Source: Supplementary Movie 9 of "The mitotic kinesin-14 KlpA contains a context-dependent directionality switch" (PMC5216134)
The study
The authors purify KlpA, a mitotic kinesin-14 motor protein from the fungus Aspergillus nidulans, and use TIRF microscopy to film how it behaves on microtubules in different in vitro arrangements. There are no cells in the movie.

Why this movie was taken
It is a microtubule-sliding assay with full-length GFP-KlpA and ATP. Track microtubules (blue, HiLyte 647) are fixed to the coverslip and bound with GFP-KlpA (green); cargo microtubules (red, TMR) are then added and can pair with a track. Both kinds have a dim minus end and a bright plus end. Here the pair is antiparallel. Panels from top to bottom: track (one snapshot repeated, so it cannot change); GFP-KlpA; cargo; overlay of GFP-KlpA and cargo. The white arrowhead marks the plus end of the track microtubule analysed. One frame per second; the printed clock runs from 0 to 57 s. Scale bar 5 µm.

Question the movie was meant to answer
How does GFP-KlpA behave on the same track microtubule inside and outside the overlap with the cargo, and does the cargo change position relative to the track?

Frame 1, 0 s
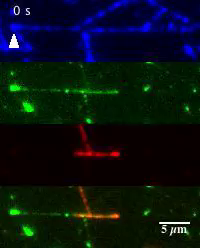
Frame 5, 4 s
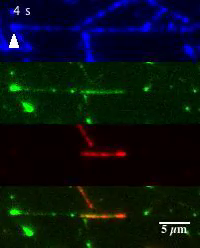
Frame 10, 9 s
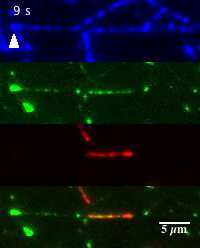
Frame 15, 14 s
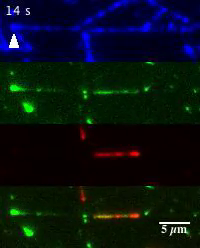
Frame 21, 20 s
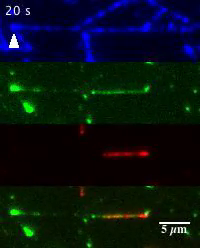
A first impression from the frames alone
A bright KlpA spot with no visible cargo tubulin runs about 12 µm toward the track's minus end. Seen: one compact spot follows the cargo for the whole movie at about 0.21 µm/s. No TMR signal lies under it, its gap from the cargo changes, and it keeps moving while the cargo stalls at 50-54 s, so it is not rigidly towed. The background expects motor behaviour to differ inside and outside the overlap, yet this spot travels outside the visible overlap in the direction of sliding. Inference: a KlpA oligomer or cluster may step toward the minus end on a single lattice, whereas the fainter early punctum moves toward the plus end. Copy number could then set direction, not only the presence of a second microtubule. A very short or unlabelled microtubule fragment under the spot would mimic this.

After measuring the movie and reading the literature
Bright motor clump walks opposite to single motors
A bright spot of the motor protein KlpA travels 12 µm towards the minus end of a microtubule independently of the sliding cargo; the paper already describes such bright minus-going particles as aggregates and plots this one, and whether motor number causes the direction is untested.

Two tests that would settle the cause are missing: no photobleaching count and no label-free image exist for this spot. What follows is what can be seen.

KlpA normally walks to the plus end on one microtubule and to the minus end when it bridges two. One bright spot in this movie breaks that rule. It runs 12.1 µm towards the track's minus end at 219 nm/s. It follows the sliding cargo but is not tied to it: the gap grows from 1.3 to 2.7 µm and then shrinks, and while the cargo nearly stops at 50-54 s the spot goes on by 0.92 µm. Cargo label under it is at most about 1% of the cargo's own. The track image has crossings, but the cargo slides at 257-261 nm/s over the whole path, as expected for a single polarity.

In Movie 3, without cargo, one bright particle runs 7.8 µm minus-ward, at a slower 81 nm/s. So 2 of 2 bright moving full-length particles go minus-ward, one in each of two movies; the low-concentration and parallel-pair movies show none. The tail-less motor also shows bright minus-ward runs. An aggregate walking on the track alone is the best reading; an unlabelled tubulin fragment remains possible.

This is already the authors' reading. They call the bright minus-ward particles aggregates and mark one in Fig. 2b and, for the tail-less protein, in Fig. 3d. This very spot is the bright diagonal of Fig. 4b, plotted without comment. Processive multi-motor clusters are known for HSET with soluble tubulin, and motor number or clustering has been linked to direction in Cin8.

The reader's further step, that copy number could set direction, remains untested. The spot is about five times a faint punctum, which fits. Against a strict rule, the faint track that the reader used as plus-end contrast goes plus-ward at about 233 nm/s, pauses, then minus-ward at about 283 nm/s at similar brightness. Both legs exceed frame-shuffled controls, though the windows were picked by eye. A second faint minus-ward run in Movie 3 passes a local control but not a stricter whole-movie one that also misses the visible plus-end flux.

The V-shaped track is one event, perhaps one reversing particle or perhaps two. It is visible in Fig. 4b and I found no mention of it. Apart from that small detail, the finding is correct but already in print.

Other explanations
1. KlpA on a short unlabelled or very weakly labelled tubulin fragment, i.e. ordinary antiparallel sliding (about 17%). For: human HSET forms processive clusters with soluble tubulin (PMC6037785); not excluded here. Against: TMR at most about 1% of cargo; compact spot.
2. Towing by an unseen cargo extension (about 2%). Against: gap changes, spot moves during the stall.
3. Part of the run is on a second microtubule of opposite polarity, so plus-ward there (about 1%). For: crossings in the blue snapshot. Against: uniform cargo sliding over the whole path.
4. Drift, splice or decoding artefact (<1%). Against: static spots stay fixed, motion is smooth.
5. Brightness strictly sets direction. For: 2 of 2 bright full-length particles minus-ward, and the authors' statement. Against: one faint minus-ward leg here (283 nm/s) and one possible in Movie 3 (about 267 nm/s; 7.6 against a local shuffled maximum of 4.2). The Movie 3 one is weak: in a blind scan of that movie it does not pass a whole-movie null (maximum 17.3, inflated by the bright particle), and neither does any plus-ward flux window (0 of 20), so that scan cannot see faint tracks.

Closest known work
Nearest: PMC5216134 (opened; source). Same protein; bright minus-ward particles on single microtubules are reported as aggregates, and this instance is plotted in Fig. 4b. Left as new: only the measured independence of this spot from the cargo, and the faint V-shaped track.
PMC6037785 (opened at passages): human HSET is processive as bright HSET-tubulin clusters, about 3-4x a single motor; there single HSET is nonprocessive, not plus-directed.
PMC5345074 (opened at passages): model in which motor number reverses direction (Cin8), citing KlpA; theory.
PMC8456603 (opened at passages): clustering affects direction and velocity of Cin8, a kinesin-5; cites earlier cluster papers, not opened.
PMC5685778 (opened at passages): Cin8 ensembles in both directions; mentions KlpA.
PMC5852081 (opened at passages): OsKCH2 is processive minus-ward without clustering.
PMC11055046 (opened at passages): model of KlpA direction; searching for cluster and aggregate gave no relevant passage.

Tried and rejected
Rigid towing; saturation and drift; second microtubule of opposite polarity (made unlikely by uniform cargo sliding); labelled fragment (not detected). Automatic centroid trace of the faint punctum failed and was replaced by a line scan with shuffled frames. A blind 20-window scan of Movie 3 passed its whole-movie null in 5 windows, all on the one bright minus-ward particle; it missed the visible plus-end flux, so its silence on faint tracks carries no weight. Brightness was not compared between movies because display scaling differs.

